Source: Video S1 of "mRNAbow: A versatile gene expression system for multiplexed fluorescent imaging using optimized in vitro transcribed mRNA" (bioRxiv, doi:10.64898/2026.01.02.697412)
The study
The authors make synthetic mRNAs with different 5' caps and modified bases, deliver them to cultured cells, tissues and embryos, and compare the resulting protein expression.

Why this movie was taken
It is part of the work on the timing of protein production. Human U-2 OS cells (named in the main text, not in the video caption) were transfected, using a lipid reagent (Lipofectamine MessengerMAX), with capped mRNA containing 5-methylcytidine and encoding mScarlet3, a red fluorescent protein targeted to the nucleus. Red is mScarlet3 fluorescence; no other marker is shown. Live fluorescence microscopy, single panel. The printed clock runs from 2.2 to 16.0 hr, presumably time after transfection. The caption gives 10 min between frames, but the file has 193 frames, some repeated, which does not fit that interval exactly, so use the printed clock. Scale bar 200 µm. The mRNA dose for this movie is not stated.

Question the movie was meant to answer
Does red fluorescence change over the hours after mRNA transfection, and if so, when and in how many cells?

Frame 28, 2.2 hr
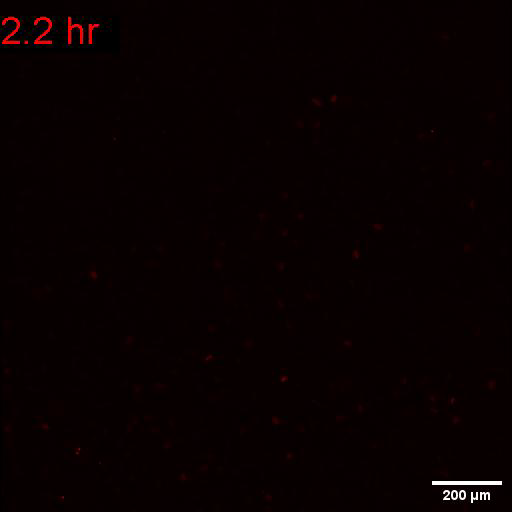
These U-2 OS cells, a human osteosarcoma line, have been handed a message they can translate but cannot copy. Lipid carriers bring the mRNA in, mostly by endocytosis, and in other systems only a small fraction escapes the endosome into the cytosol. There the cap recruits initiation factors and ribosomes make mScarlet3, while 5-methylcytidine probably helps the transcript avoid innate RNA sensors. Because transcription is bypassed, the remaining delays are uptake, escape, translation, folding and chromophore maturation, followed by import into the nucleus; mScarlet3 was reported to mature about four times faster than mScarlet in mammalian cells (PMC11457934). Each nucleus therefore reports the balance between protein made and protein lost, and the film asks when that signal appears and in how many cells.

The field stays dark from 0.0 to about 1.0 hr on the film's clock, then the first very faint nuclei become detectable between about 1.2 and 1.5 hr and roughly 50 to 100 can be found by 2.2 hr. The earliest cells therefore passed through escape, translation and maturation within about an hour and a half. Their unequal brightness probably reflects uneven mRNA delivery or escape. A few sharp points were already there at 0.0 hr and do not brighten, so they are debris or autofluorescent particles, not reporter. Without a marker for all cells, the silent cells cannot be counted, so the responding fraction is unknown.

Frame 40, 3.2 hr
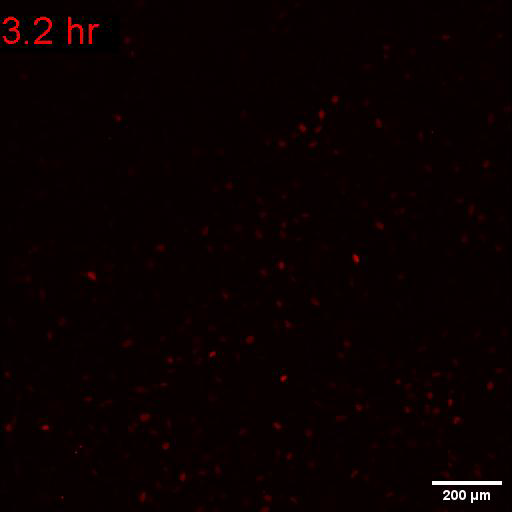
The detectable expressing cells are now in net accumulation: mature mScarlet3 is reaching their nuclei faster than it is lost. Over this hour, total signal above background rises more than fourfold; faint nuclei brighten steadily in place and many previously undetectable ones emerge, taking the readily visible population from about 50 to about 200. The rise is gradual and spread across the field, as expected if each cell translates its own cytosolic mRNA pool. Because the chromophore matures slowly, part of this gain probably reflects protein made before or early in the interval. Uptake itself is not visible, so nothing can be said about cells that took up message but stay dark.

Nuclei differ in when they appear and how fast they brighten, and some latecomers now outshine cells detected earlier. Late endosomal escape could explain the new arrivals, but so could slow accumulation finally crossing the detection limit. The few sharp points present from the start do not brighten while nuclei around them do, which confirms that they are not expressing nuclei.

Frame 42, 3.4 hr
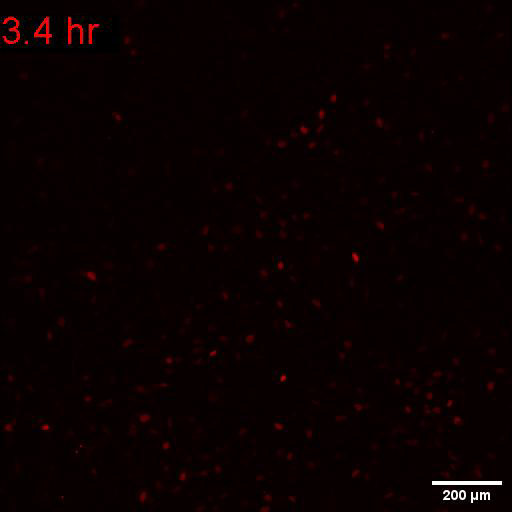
The visible cells are still in net accumulation, with mature mScarlet3 building up in nuclei that were already positive. Over about 10 minutes total signal rises by roughly a fifth: nuclei that can be followed gain about 14% each while staying almost in place, and a few very faint ones become easier to see. So most of the gain comes from continued output by known expressers rather than a new wave of responding cells.

This interval is shorter than the expected maturation time of mScarlet3, so much of the added light probably comes from protein translated earlier that has only now become fluorescent. It therefore says little about whether translation itself is speeding up. The brightest nuclei remain well ahead of their neighbours, as expected if cells differ in how much mRNA reached the cytosol, although differences in translation capacity could do the same.

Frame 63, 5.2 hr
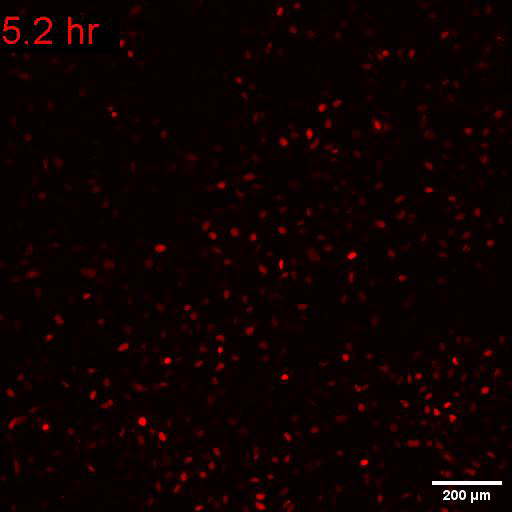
The expressing cells are still translating the delivered mRNA. mScarlet3 made before 3.4 hr should mostly have matured within the first hour or so, yet many nuclei keep brightening through the end of this 1.8-hour interval. New protein must therefore be reaching nuclei faster than it is lost, so the usable mRNA is not exhausted.

Recruitment into the visible population also continues: faint nuclei emerge steadily between the early expressers, taking the count from well over a hundred to several hundred. The gradual rise fits low-output cells crossing detection at different times, though late endosomal escape could add some. Brightness stays very uneven, and the strongest nuclei may be near the display limit, which would hide their further gain.

The cells are alive and motile, with many nuclei shifting by about a nuclear diameter or more. One early bright cell on the left becomes dimmer and broader; flattening or a focus change could explain this as well as protein loss, so it does not show general decay.

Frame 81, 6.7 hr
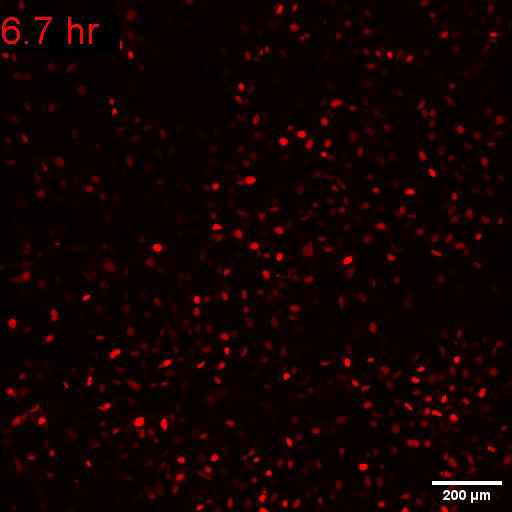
The mRNA in the expressing cells remains productive at 6.7 hr. Many nuclei brighten steadily through the interval without a clear plateau, so mature mScarlet3 still enters them faster than it is lost. A constant synthesis rate with little protein loss would produce this rise, so translation need not be speeding up.

More of the gain now comes from established expressers, though faint nuclei keep emerging among them. Some moderate expressers join the brightest group, including a nucleus in the upper right half that brightens strongly late. The spread in output therefore is not a fixed early ranking, perhaps because mRNA release or translation differs in timing.

One bright nucleus in the upper centre-right loses most of its signal within about 12 minutes and leaves a dim, patchy remnant. That is too abrupt for ordinary protein turnover. Mitotic envelope breakdown could disperse the protein, but no clear daughter nuclei follow, so rupture, death or a focus change remains possible.

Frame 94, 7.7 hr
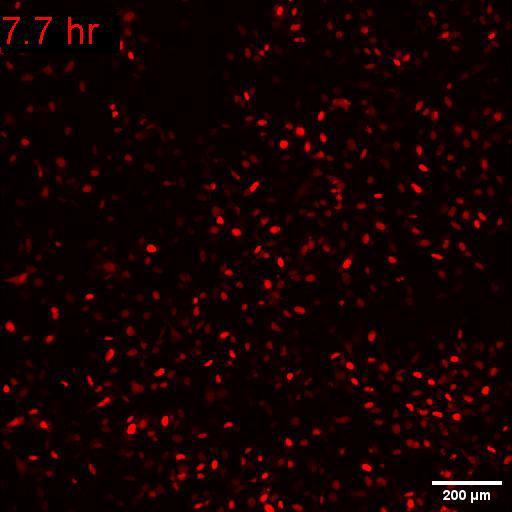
The expressing cells still have translatable mRNA at 7.7 hr. About four in five of the nuclei that can be followed gain signal, and total signal rises by nearly 30% over the hour, so mature mScarlet3 still enters them faster than it is lost. Few new nuclei appear compared with earlier hours, so most of the change comes from established expressers. The brightest nuclei change little, which could mean a local plateau or simply the display limit.

One bright nucleus in the upper right half stays compact while a smaller positive body moves up against it by about 7.4 hr; from 7.5 hr the two are replaced by a single broader, dimmer, patchy signal. Nuclear protein escaping into the cell, as in mitotic envelope breakdown or rupture, would explain this, but so would two flattened cells overlapping. No daughter nuclei are visible yet.

Nearby, a loose arc of small positive bodies draws into a tighter, brighter cluster over the hour. These could be neighbouring cells converging or nuclei or fragments within one large cell; without a membrane marker, the two cannot be separated. Elsewhere, many nuclei shift and turn, consistent with motile cells.

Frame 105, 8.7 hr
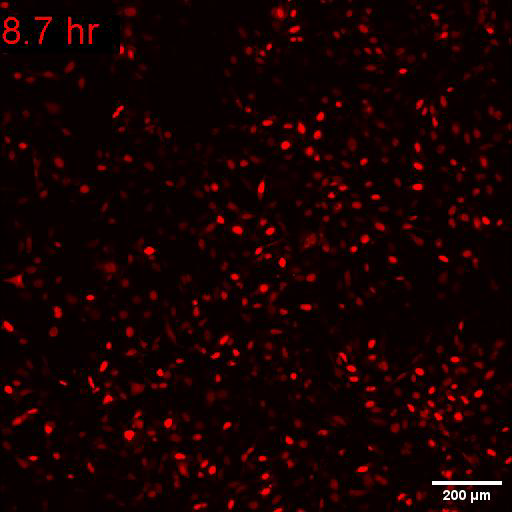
Protein still reaches nuclei faster than it is lost, but the gain is slowing. Most of the nuclei that can be followed still brighten, by a typical 15 to 20% over the hour against about 30% in the hour before, and total signal rises by about 12%. The number of visible nuclei hardly changes, so established expressers supply nearly all of the gain. Dim and moderate nuclei slow as well, so the display limit in the brightest ones is not the cause. Declining usable mRNA would produce this, and so would rising protein loss; the mRNA is clearly not exhausted in its effect yet, although late maturation adds some of the light.

The clustered bodies in the upper right half stay tight until about 8.3 hr, then separate by 8.5 hr into a loose ring of distinct, nucleus-sized bodies. That favours neighbouring motile cells crowding together and moving apart over fragmentation of one nucleus, though a large multinucleate cell remains possible.

Above them, the broad, patchy signal contracts from about 7.9 hr and is a single compact body by 8.1 hr. With no clear daughter pair, cell retraction or death fits at least as well as completed mitosis.

At the left edge, a cell with signal filling its pointed outline persists, so some mScarlet3 is probably cytoplasmic there.

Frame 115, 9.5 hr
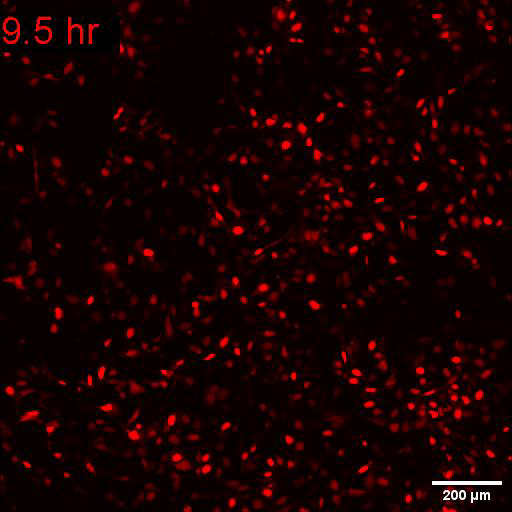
Accumulation continues but keeps slowing: total mScarlet3 signal rises by about 7%, a little over half of the nuclei that can be followed still brighten noticeably, and few new ones appear. Declining translation of a stable protein would give this curve, and so would rising protein loss.

Some individual cells change more abruptly. Right of centre, a broad, patchy signal condenses by about 9.1 hr into a compact, bright mass that persists. It looks split into two halves, but that split follows the compression grid, so a single contracted cell or nucleus is as likely as a pair of daughters. The summed signal there hardly changes as it condenses, so mScarlet3 is being concentrated rather than newly made.

Left of this mass, an elongated bright body shortens at 9.1 hr and within about 5 minutes is a small, dense, round body that stays that way. Protein turnover cannot act so fast; rounding and death, or detachment, fits best. A bright nucleus just below it disappears between 9.2 and 9.3 hr, through envelope breakdown, rupture, detachment or a focus change.

Nearby, faint streaks now outline long cell processes, so some mScarlet3 is probably cytoplasmic there, perhaps because import is incomplete or a nucleus has leaked.

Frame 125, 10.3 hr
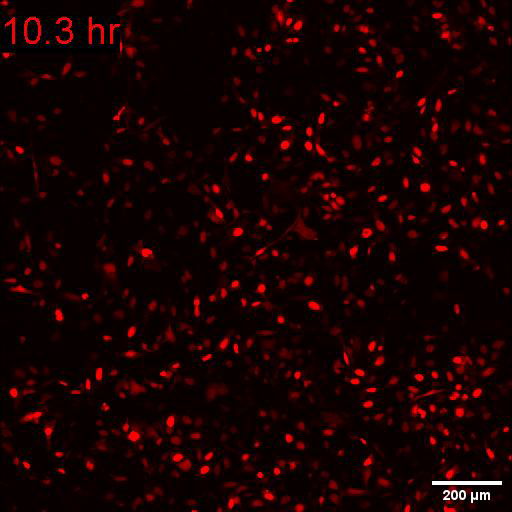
Supply of mScarlet3 now only slightly exceeds its visible loss: total signal rises about 4% over the interval, typical nuclei gain under 10%, and neither a new wave of expressers nor general fading appears. In another single-cell study of mRNA transfection, stable eGFP peaked at around 9 hr and then held, whereas a destabilized version declined after about 10 hr (PMC6288153), so levelling near this time is what a long-lived reporter would do as its message decays.

Right of centre, the compact mass persists until about 9.8 hr, becomes one uneven patch by 9.9 hr and spreads by 10.3 hr into a pointed cell body with a long process. This is a cell re-spreading with mScarlet3 in its cytoplasm, and no daughter nuclei emerge, which argues against mitosis. Nuclear leakage or incomplete import could put the protein there.

Just above and to its right, loosely grouped nuclei draw into a tight rosette again. If this is the earlier cluster, repeated gathering keeps a multinucleate cell plausible alongside crowding neighbours. In the lower right, a cell stretches into a longer labelled streak by about 10.1 hr, showing that cells still change shape while total output changes little.

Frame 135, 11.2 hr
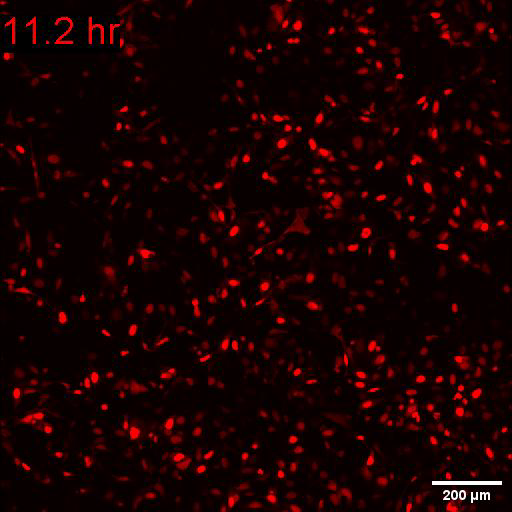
MScarlet3 supply and loss are almost matched: across nearly an hour total signal gains only about 4%, mostly from dim and moderate nuclei, with no new wave of expressers and no general fading. Nuclei well below the display limit level off too, so the plateau is real, though it cannot reveal whether translation continues at a low rate or stable protein simply persists.

The pointed cell right of centre stays spread with its long process, and its signal becomes more even, with no distinct nucleus re-forming. The summed signal around it stays within a few percent, so mScarlet3 has been redistributed through the cytoplasm, either leaked or poorly imported, rather than destroyed. A flat shape with no daughter nuclei further weakens mitosis.

In the rosette just above and to its right, one body enlarges into a broad bright patch by about 10.7 hr, while smaller bodies remain beside it. Overlapping neighbours, protein spreading beyond one nucleus or a reshaping multinucleate cell would all fit. In the lower right, the long labelled streak lasts until about 11.0 hr and is gone by 11.1 hr, probably because that cell retracted its process.

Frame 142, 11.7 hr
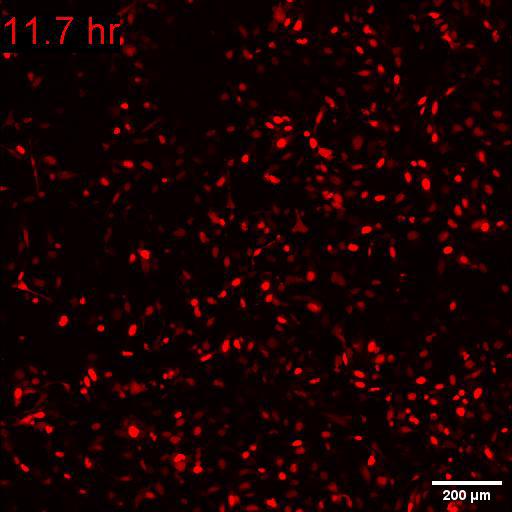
The population has reached balance between mScarlet3 supply and loss. Over half an hour total signal is flat, most nuclei keep their brightness or gain slightly, and neither new expressers nor general fading appears, so the visible changes are mainly in cell shape and position.

The pointed cell right of centre withdraws the long process toward its lower left at about 11.2 to 11.3 hr and its body narrows, probably through actomyosin contraction after adhesions release. Its signal remains diffuse, with no distinct nucleus, which supports cytoplasmic mScarlet3. The body does not clearly brighten as it narrows, so some protein may have been lost, although a focus change could hide a gain.

In the lower right, a second crowded group of nucleus-sized bodies stays tight until about 11.6 hr, then loosens into discrete bodies by 11.7 hr. This resembles the earlier rosette, so such gathering is not unique to one cell. Motile neighbours crowding and parting could explain it, but a multinucleate cell cannot be excluded without a membrane marker.

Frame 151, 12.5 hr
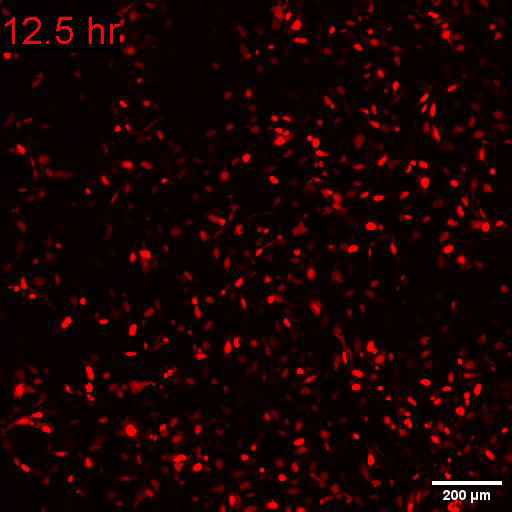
The population is still near balance between mScarlet3 supply and loss. Total signal slips by only about 2% while the nuclei that can be followed hold or gain slightly, with no new wave of expressers. Long-lived protein could sustain this whether or not much mRNA remains; the small net loss comes from nuclei that disappear or collapse, not from dimming of the rest.

Right of centre, the pointed cell keeps its upper process until about 12.0 hr, then draws it in and becomes a blunt, compact body by 12.5 hr. This continues its earlier contraction, and its evenly spread signal still fits cytoplasmic mScarlet3. In the upper centre-right, a long bright body shortens at 11.8 hr and is gone by 11.9 hr, with a new small, round, bright body at its lower end. That is too fast for protein turnover; rounding and death, or abrupt retraction, is more likely.

Nearby, a tight group of nuclei loosens into separate bodies by about 12.2 hr, another case favouring motile neighbours. The rosette's broad patch persists with smaller bodies beside it, leaving its identity unresolved.

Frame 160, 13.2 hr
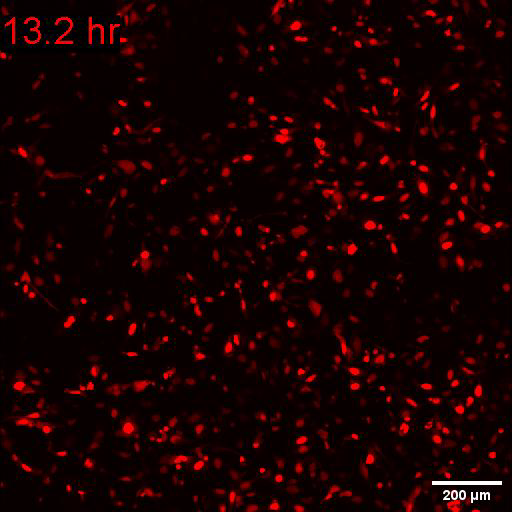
Surviving cells hold their mScarlet3 while the population slowly loses members. Nuclei that can be followed stay level or gain slightly, yet total signal drifts down by about 2% and no new wave of expressers replaces those lost. Uniform protein decay or bleaching would dim the survivors, so cell loss is the better reading of the drift.

A few cells change sharply. In the left upper half, a compact bright nucleus becomes a larger, dimmer oval between 13.0 and 13.2 hr; mScarlet3 leaking into the cytoplasm would explain this, as would flattening. Just left of centre, an oval nucleus shrinks to a small round body by about 13.0 hr and then draws out into a thin, beaded streak, perhaps a collapsing or fragmenting cell. In the lower right, a large bright body is replaced within about 5 minutes, near 12.8 hr, by several small, sharp bodies that persist, which favours death with fragmentation over turnover.

The formerly pointed cell right of centre stays compact and evenly labelled, so its contraction has stopped without visible collapse. A neighbour's thin process persists until about 13.0 hr and then disappears, probably by retraction. The rosette's patch narrows and spreads again, which favours reversible reshaping or shifting overlap.

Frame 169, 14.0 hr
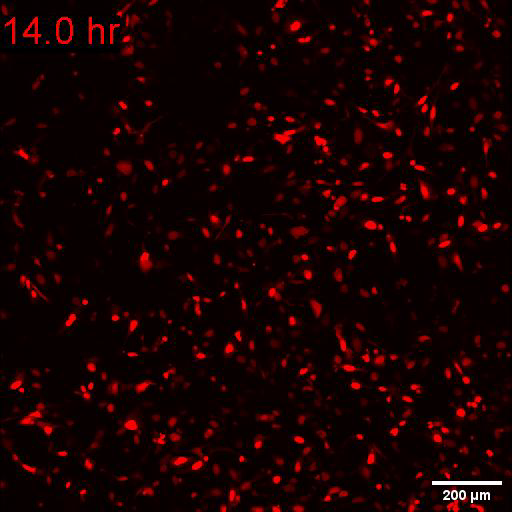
Surviving nuclei still hold their mScarlet3 through 14.0 hr, so the protein outlasts the early rise by hours, whether through residual translation or stability. The population as a whole is now shrinking: total signal falls by about 3% and the number of visible nuclei drops from about 720 to about 690, with no new expressers to replace them. Nuclear outlines stay equally sharp, so a focus drift does not explain the loss.

In the lower right, a large bright nucleus keeps its oval form until about 13.8 hr, then gives way within about 10 minutes to a tight group of smaller, sharp bodies. Nuclear fragmentation in a dying cell fits that speed best, but neighbours moving into its place, or division, remain possible without a DNA marker.

Other changes look like motility. The rosette's broad patch contracts from about 13.5 hr into a compact, brighter oval beside its smaller bodies, consistent with reshaping that concentrates protein already made. A long, faint streak in the left upper half breaks by 13.9 hr into a small body at one end and a separate dim one, probably as that cell retracts or pulls apart. The large, dim oval nearby persists, so whatever enlarged it did not quickly destroy the cell, and the formerly pointed cell remains compact and evenly labelled.

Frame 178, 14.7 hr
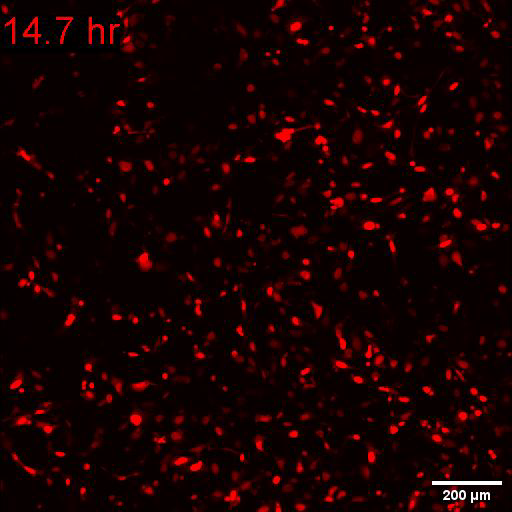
The surviving cells keep their mScarlet3 through 14.7 hr, but the visible population goes on thinning slowly: total signal edges down by about 1% and the count falls from about 690 to about 670 nuclei. Since nuclei that can be followed do not dim, the loss is of cells rather than of protein within cells, and the plateau still cannot separate residual translation from protein stability.

Cells keep rearranging against this background. In the lower right half, the small sharp bodies left where a large bright cell broke up near 12.8 hr draw into a bright, beaded column by 14.3 hr that persists. Fragments of a dying cell being pulled together, or engulfed by a neighbour, would produce this; converging neighbours remain possible. In the upper right half, a spindle-shaped bright cell broadens into a triangle between 14.5 and 14.7 hr. Its outline suggests spreading with some mScarlet3 in the cytoplasm; the display limit could hide any dimming.

The large oval in the left upper half now looks smaller and somewhat brighter. Such recovery favours flattening or focus change over irreversible leakage. In the lower left, a large bright nucleus becomes rounder without dividing, so mitotic entry is only one possibility.

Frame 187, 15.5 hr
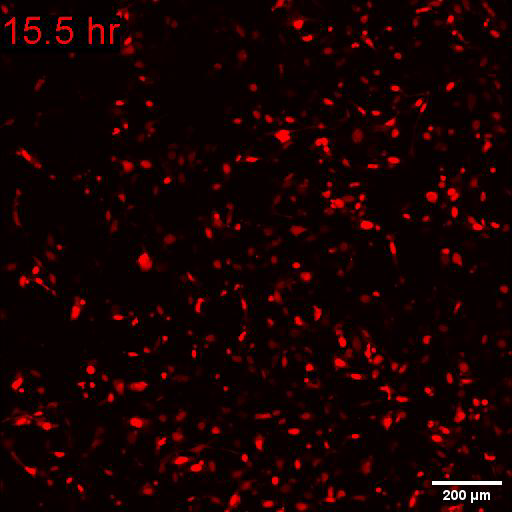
The population keeps losing visible members through 15.5 hr while the survivors hold their mScarlet3. Total signal falls by about 3% and the count from about 670 to about 620 nuclei, yet nuclei that can be followed stay level or gain slightly. Long-lived protein in surviving cells explains that stability whether or not translation continues.

Abrupt losses account for part of the decline. Right of centre, a compact nucleus persists until about 14.8 hr and is gone by 15.0 hr, leaving faint streaks. Nuclear leakage into a thin cell, or death, would fit this better than turnover. In the lower right half, another bright nucleus shrinks to a small round body by 15.0 hr, comes to lie over a dim neighbour and is lost by about 15.3 hr, leaving a broad, dim patch. Death or retraction fits the first step; the patch may be largely the neighbour.

Beside the rosette, an elongated cell stretches into a thin streak by 15.2 hr and vanishes by 15.3 hr; small bodies then appear nearby. Rapid retraction after adhesion release is likely, but fragmentation is possible.

The triangular cell rounds back into an oval, so its spreading was temporary. The rounded lower-left nucleus becomes oval again without dividing, weakening mitotic entry as its explanation.

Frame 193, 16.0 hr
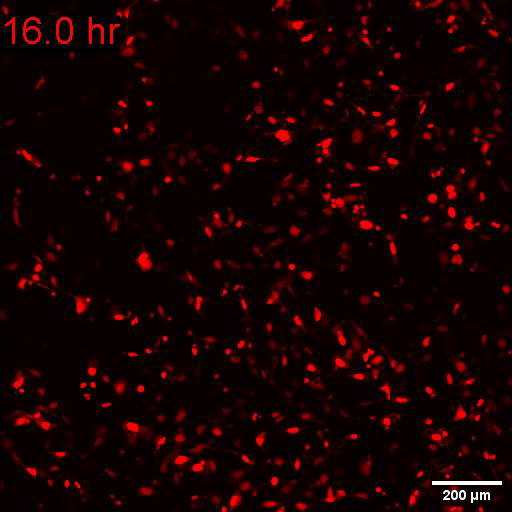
The population ends slightly past its maximum: total mScarlet3 signal is about 13% below the level near 11.5 hr, and visible nuclei have fallen from about 730 to about 600, while nuclei that can be followed keep their brightness. The late decline is therefore mostly loss of visible cells, not general fading of the protein. Across the film, the first nuclei appear between about 1.2 and 1.5 hr, signal rises fastest until about 8 hr, gains more slowly to about 11 to 11.7 hr, then declines a little. Display saturation could hide later gains in the brightest nuclei, and the responding fraction stays unknown without a marker for all cells.

Some cells still change abruptly. In the lower left, an elongated bright body shortens and becomes a small round one by about 15.8 hr, then stays that way. Lower centre, a long streak gives way to a small body by 15.6 hr, which looks patchy by 15.9 hr. Rounding followed by fragmentation would suggest death, but mitotic rounding or simple retraction remains possible.

At the left, a bright cell broadens into a triangle with a thin labelled line reaching toward its neighbours, so some mScarlet3 is probably cytoplasmic there.

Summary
U-2 OS cells translate the delivered mRNA in the cytosol, without transcription, and import most of the mScarlet3 into their nuclei. Nuclear fluorescence therefore reports protein made and matured minus protein lost, and it lags translation by the maturation time. The field is dark at 0.0 to 1.0 hr except for a few sharp particles; the first faint nuclei appear between about 1.2 and 1.5 hr. About 50 to 100 are detectable at 2.2 hr, about 200 at 3.2 hr and about 500 at 5.2 hr, as cells cross detection at different times. After about 5 hr established expressers supply most of the gain, so usable mRNA remained through much of the rise. Total signal reaches about three quarters of its maximum by 7.7 hr, climbs more slowly to a peak near 11 to 11.7 hr, then falls by about 13% to 16.0 hr. Over that decline visible nuclei drop from about 730 to about 600, while nuclei that can be followed hold or slightly gain brightness, so the loss is mainly of visible cells rather than of protein within cells. Slower translation with stable protein, or continuing translation matched by loss, would both fit the steady survivors; in another mRNA study stable eGFP likewise peaked near 9 hr and held (PMC6288153). Throughout, cells move, stretch and retract, and some bright bodies collapse to small round remnants within minutes, too fast for protein turnover.

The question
Yes, fluorescence changes: it appears from about 1.2 to 1.5 hr, rises fastest before about 8 hr, peaks near 11 to 11.7 hr and then declines slightly. The 2.2 and 6.7 hr frames show the rise; 11.7 and 16.0 hr show the peak and the thinner final population. The timing is answered clearly. Roughly one in eight to one in seven late nuclei contains saturated signal, but unsaturated nuclei level off too, so the plateau is not made by the display. "How many cells" is answered only partly: about 700 nuclei become visible, but this depends on the detection threshold, and without a marker for all cells the responding fraction is unknown. This movie has no untransfected control. A companion movie of a different, largely cytoplasmic reporter keeps brightening to 16 hr, so the levelling here need not hold for every mRNA or protein.

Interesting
1. Some cells show mScarlet3 outside the nucleus, with labelled processes and pointed outlines at 10.3 and 11.2 hr and a triangular cell at 16.0 hr. In the pointed cell the summed signal hardly changed as it spread, so protein was redistributed rather than destroyed. Import may be saturated, or nuclei may leak. I am fairly confident of the distribution, not the cause. A membrane dye, a nuclear-envelope marker and an mRNA dose series would test this.

2. From about 11 hr, bright bodies vanish or shrink to small round remnants more often than bright ones appear, as at 12.8 hr in the lower right and about 15.8 hr in the lower left. Death, perhaps from lipid or RNA stress or simply from long imaging, is my best guess, though detachment and motility contribute. Confidence is moderate; a caspase reporter, a DNA label and mock-transfected cells would decide it.

3. Nuclear brightness differs widely between cells at every stage. Uneven endosomal escape is a plausible cause, as are differences in translation or cell size. I am confident of the spread, not its source. Single-molecule FISH, or a second mRNA delivered in the same or separate lipid particles, would help.

